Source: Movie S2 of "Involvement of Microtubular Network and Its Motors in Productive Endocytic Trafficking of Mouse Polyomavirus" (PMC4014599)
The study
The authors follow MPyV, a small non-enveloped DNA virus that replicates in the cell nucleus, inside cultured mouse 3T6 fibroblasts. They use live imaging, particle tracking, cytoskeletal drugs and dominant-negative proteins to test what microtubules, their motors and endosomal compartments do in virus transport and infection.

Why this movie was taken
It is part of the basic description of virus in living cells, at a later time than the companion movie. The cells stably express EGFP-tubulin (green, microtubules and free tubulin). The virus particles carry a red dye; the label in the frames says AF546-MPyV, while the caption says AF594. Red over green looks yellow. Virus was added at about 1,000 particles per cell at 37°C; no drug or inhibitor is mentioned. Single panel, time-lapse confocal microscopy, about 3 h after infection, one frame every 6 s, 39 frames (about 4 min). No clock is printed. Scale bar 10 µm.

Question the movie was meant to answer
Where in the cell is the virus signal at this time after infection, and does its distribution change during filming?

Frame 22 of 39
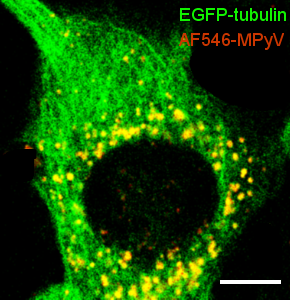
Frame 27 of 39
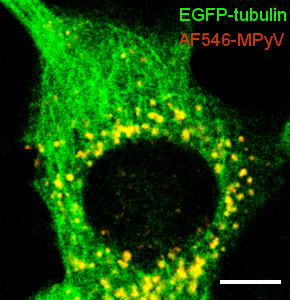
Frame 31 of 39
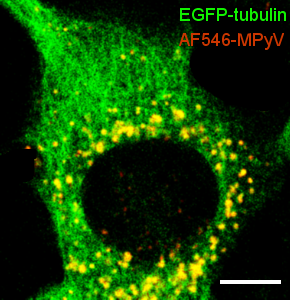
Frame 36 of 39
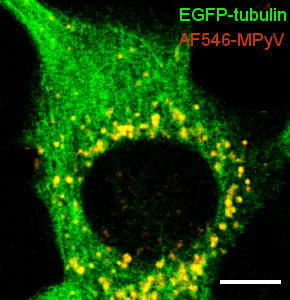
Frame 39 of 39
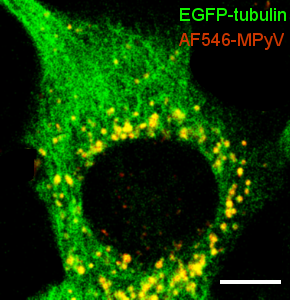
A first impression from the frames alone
Transient thin curved virus-bearing strand. Seen: spots become linked by a thin dye-bearing strand that bends into a hook about 4 µm long, lasts several frames, then gives way to separate spots. Inference: a tubular endosome or ER-directed tubule carrying virus would be notable, because the virus must reach the ER. A row of vesicles on one microtubule would look alike. Persistence over several frames argues against motion blur.

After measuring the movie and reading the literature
A virus-dye thread forms and breaks up
In one mouse cell three hours after infection, dye carried in by the virus briefly forms a thin hooked thread a few micrometres long that then becomes separate spots, possibly a membrane tubule drawn from a virus-carrying compartment, though a row of small vesicles is not excluded.

What could not be tested comes first. The movie has no membrane, endosome or endoplasmic reticulum (ER) marker, no neighbouring planes, and a red channel clipped to black in 78% of pixels. So neither a tubule nor a route to the ER can be shown. Two tests of selectivity came out against me: neighbouring spots often look linked (491 of 2,096 pairs), and the strand's path scored as high in 21 of 35 frames outside the event for one frame's path, 4 of 35 for another.

What is seen is one hooked strand in one cell. Nearly all virus dye sits in round bodies around the nucleus. Between the cell edge and the nucleus a short stub lengthens, and in frames 33-36 a bent thread joins two brighter bodies. With its ends it is 3.4-4.8 µm long, close to the first reader's 4 µm. It stays above its flanks in frames 33-35 but not quite in 36. From frame 37 there are separate spots. The thread is no wider than an isolated spot (0.41-0.49 against 0.52 µm). Its ridge moves less than a pixel per frame on average, so a single moving particle did not smear it. Two weaker strand-like events occur in the same cell, one judged by eye alone. None was seen in 2 other movies, which were earlier and poorly suited.

The reading I favour, at about one in two, is a tubule drawn from an endosome or lysosome that then split or retracted. The main rival is a row of dim vesicles. The brightness along the thread is uneven, dipping to 10 of 255 in frame 34, and at a modest threshold the hook breaks in two in frame 33. Both favour the rival; the shared bend kept for about 18 seconds favours the tubule. Tubulin signal does not decide. The dye may be digested capsid rather than whole virus.

The paper uses this movie only for perinuclear accumulation. Figures 1, 2, 7 and S2 show spots, tracks and vesicle-like bodies, not virus tubules. The nearest work I opened shows transferrin tubules pinching off endosomes; the polyomavirus reviews opened describe vesicles. An SV40 precedent recalled from memory was not checked. What is left as possibly new is one live example with mouse polyomavirus dye. Faster two-colour imaging with late-endosome and ER markers would settle it.

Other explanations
1. Spots in a row (separate vesicles, perhaps on one microtubule): about 0.28. FOR: brightness dips to 10 along the thread; green slightly raised in 3 of 4 frames; simulated equal vesicles up to about 0.5 µm apart look continuous (trough/peak 0.93 at 0.49 µm), and wider ones look beaded (0.37 at 0.82 µm). A few dim vesicles could therefore suffice. AGAINST: they would have to keep a bent shape together for about 18 s.
2. Chance line-up or an out-of-focus structure changing plane: about 0.1. FOR: single plane, dense spots, non-selective tests. AGAINST: coherent bend and small mean shifts.
3. Virus in an ER tubule: about 0.07. FOR: paper reports overlap with ER marker BiP at 5 h. AGAINST: no marker here, no network or junction seen.
4. Motion smear: about 0.03. AGAINST: same shape in successive scans 6 s apart.
5. Compression, bleed-through or display artefact: about 0.02. AGAINST: seen in red alone; channels scanned sequentially; brightness step lies at frame 22.

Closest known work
Nearest in form, opened: PMC3091875, live transferrin-filled tubules that pinch off from EGF-positive endosomes. Same: thin dye-filled tubule, then separation. Differs: cargo, early stage, two cargo markers to prove it.
Nearest in subject, opened: PMC4014599 (source), same virus and cells, vesicles and particles only; PMC7019765, review from the same department: MPyV in vesicles along microtubules, SV40 in membrane vesicles along microtubules to the ER; no virus-filled tubule in the passages read.
Also opened: PMC1087894 (no match for tubules), PMC7602598 and PMC5985306 (tubules only at uptake).
Abstracts only: PMC10203878, PMC5412567, PMC8203412, PMC4637876: tubules of lysosomes or endosomes, Rab10 tubules, liposome-induced tubules in NIH3T3 cells.
Lead from memory, not opened: Pelkmans et al. 2001, fluorescent SV40 in tubular carriers; if right, the nearest precedent.
LEFT AS NEW: at most, one live example of dye-labelled MPyV in such a thread.

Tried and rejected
Spot-pair linkage as a null: not selective, 491 of 2,096 linked. Same-path score over all frames: not selective for the frame-34 path (21 of 35 frames outside the event as high or higher), better for the frame-35 path (4 of 35). Automatic search for thin objects: hook whole only in frame 34, in two pieces in 33, missed in 35-36; elsewhere it also picks up merged spot chains. Green excess: inconclusive. Width of strand B: spoiled by a neighbour. My earlier statement that five or more evenly spaced vesicles would be needed: withdrawn, because the uneven profile allows fewer. Strand C as virus within the nucleus: not claimed, since cytoplasm above or below cannot be excluded. First crop was centred too low.

